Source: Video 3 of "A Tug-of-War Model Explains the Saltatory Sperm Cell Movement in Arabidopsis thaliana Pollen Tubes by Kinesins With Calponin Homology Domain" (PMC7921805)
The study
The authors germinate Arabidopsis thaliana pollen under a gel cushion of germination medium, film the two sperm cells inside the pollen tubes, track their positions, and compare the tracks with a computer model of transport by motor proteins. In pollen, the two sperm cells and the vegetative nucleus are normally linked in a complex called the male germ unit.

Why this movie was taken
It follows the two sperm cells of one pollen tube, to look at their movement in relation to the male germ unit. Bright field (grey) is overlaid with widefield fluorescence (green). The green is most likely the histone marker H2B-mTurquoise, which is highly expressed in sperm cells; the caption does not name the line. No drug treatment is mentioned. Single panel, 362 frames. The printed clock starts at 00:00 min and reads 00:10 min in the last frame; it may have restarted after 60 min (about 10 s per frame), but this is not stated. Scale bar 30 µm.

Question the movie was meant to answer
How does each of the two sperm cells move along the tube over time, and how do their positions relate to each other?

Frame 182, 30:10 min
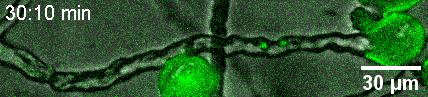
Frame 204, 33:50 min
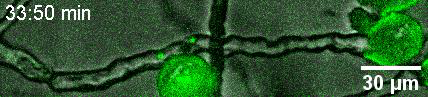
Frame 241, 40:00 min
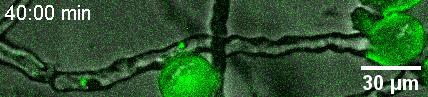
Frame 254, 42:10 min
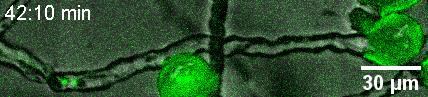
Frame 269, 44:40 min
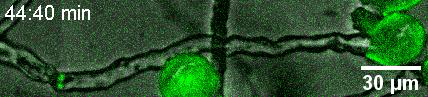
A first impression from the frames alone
The sperm pair repeatedly splits over tens of µm and re-forms at 2-5 µm spacing. Seen: the sperm stay within about 3-11 µm until about 30:10, then part by up to about 75 µm, meet at 41:10, pair at the bend from 42:10 to 46:00, part by 105-110 µm, and pair again by 59:40. Known: the male germ unit is usually treated as a physically connected complex. Inference: a 110 µm excursion is many sperm lengths, so the link must be lost, extraordinarily extensible, or able to re-form by adhesion when the cells meet. Repeated close pairing after such gaps is the unexplained part. Meeting at common stall sites is the simplest alternative.

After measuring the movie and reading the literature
Separated sperm cells meet again, perhaps by chance
In one pollen tube the two sperm cells drift up to about 110 µm apart and come close again four times, which is about as often as two independent travellers stalling at the same narrow spot would meet, although one meeting lasted unusually long.

What could not be tested: membrane contact, a second dissociated pair, and a full independent-cargo simulation. One test went against my reading and is given below.

In a pollen tube the two sperm cells normally travel as a linked pair. Here, in one tube, the link appears to fail. The nuclei move as a unit until about frame 181, then come apart. From frame 199 they are more than 20 µm apart in 114 of 164 steps, reaching 74 µm at frame 224 and 111 µm at frame 331. The signal is strong and no frames are spliced. The first reader's observation holds with corrections: four close episodes follow the split (frames 193-196, 248-249, 254-281, 359-362), three lasting only 2-4 frames.

Does the re-pairing need a special explanation? Its frequency does not. The tube has a narrow neck that neither sperm is seen to pass, and both stall there. I slid one track in time against the other, keeping each cell's habits but destroying coordination. Independent tracks gave 4.8 encounters (4 seen) and 12.8% close time (21.0% seen, p = 0.23). The same statistic recognises the linked pair before the split. All three completed contacts ended in separation.

Its duration may. The 28-frame neck episode exceeds about 99% of shifts (p = 0.011, uncorrected), the cells left the neck together, and close-range velocities after the split still correlate (r = 0.64, 38 steps). The final meeting, away from the neck, ended with both nearly still, but the movie stops. The test is weak with one pair, and a shared stream could also produce joint motion. Speeds of distant cells correlate slightly (r = 0.21), but my bright-field tests of streaming failed or lacked a control. So chance meeting is favoured at about 0.65, and temporary sticking is open. A tether surviving 111 µm is unlikely.

The other movies show only linked pairs at about 4 µm, so nothing here extends beyond this tube.

The source paper reports dissociation and independent motion from this movie, but not the re-meetings. Ge et al. 2011, cited for sperm separation by warmth, could not be opened.

A by-product matters for reuse. All eight panels of Figure 2B match every seventh movie frame from 332 back to 283, in reverse (rms 1.4 px against 30.7 px forward); Figure 2A runs forward at the same step. The figure's 20 s corresponds to 70 s on the movie clock. Bleaching supports the movie's direction. Speeds, up to 3.1 µm/s on the printed clock against about 10 nm/s in Table 1, need caution.

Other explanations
(1) Temporary re-adhesion on contact, about 0.2. For: the long neck episode (1 of 4), joint departure, close-range velocity correlation after the split, the final joint stop. Against: 3 of 3 completed contacts ended in separation, two of them after 2-4 frames; speeds within the frame 193-194 encounter were unequal (-1.49 and -0.41, then -0.30 and -1.11 µm/s); meeting number not above chance. (2) A persistent, very extensible tether, about 0.03. For: repeated return; r = -0.23 above 50 µm. Against: stretch to 110 µm; signed velocities beyond 20 µm are not anti-correlated beyond shifts (p = 0.30). (3) A common driver such as streaming bursts, about 0.3 as a contributor, not exclusive. For: steps up to 3.1 µm/s on the printed clock; beyond 20 µm log speeds correlate at r = 0.21, above all tested shifts. Against or inconclusive: lumen activity did not follow sperm speed beyond chance (p = 0.15) and the off-tube control correlated too; local organelle displacement rho 0.11-0.14 with 51-52% same sign, no positive control. If true, this would break the strict independence of the two tracks without any adhesion. (4) Artefact, <0.03: two clean continuous tracks.

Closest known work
Nearest opened: PMC7921805 (source), same movie; reports dissociation and independent motion. Left as new: only the measured separations, the count of 4 meetings and the chance test, in one tube. Ge et al. 2011 Planta (not in PMC, NOT opened; known through citations in PMC7921805, PMC8062503 and PMC11828830): warmth dissociates the Arabidopsis male germ unit and sperm travel individually; whether it reports re-meeting could not be checked, so no claim of first report is made. PMC8062503 (opened at passages): says heat-induced transport defects come with separation of the sperm pair; no re-pairing in passages read. PMC11828830 (opened at passages): electron microscopy of the interlocked sperm-sperm border; says elevated temperature separates sperm. PMC11211427 (opened at passages): germ unit oscillates when the cytoskeleton is disturbed; no sperm-sperm splitting in passages read. PMC9729840 (opened at passages): vegetative nucleus separated from sperm in mutants, a different pair. PMC10346980 (opened at passages): actomyosin-dependent lipid droplet movement in pollen tubes; no speed figure found. PMC11286290 (search abstract only): germ unit linkage in gum mutants.

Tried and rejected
Splices or duplicate frames (none). Adhesion by total close time, episode count and close time off the neck: all within the shift null, so not shown, but the test is weak and the longest episode went the other way (p = 0.011). Tether by anti-correlated velocity when far apart (not significant). Streaming by bright-field lumen activity (p = 0.15; the off-tube control region also correlated, rho 0.15, so the measure is not trustworthy). Local organelle cross-correlation (weak; 10 s sampling too coarse for µm/s motion; no positive control; uninformative). Identity through fused frames 248, 256, 258-259 and 270-277 cannot be kept, so 'which cell left' is not claimed.

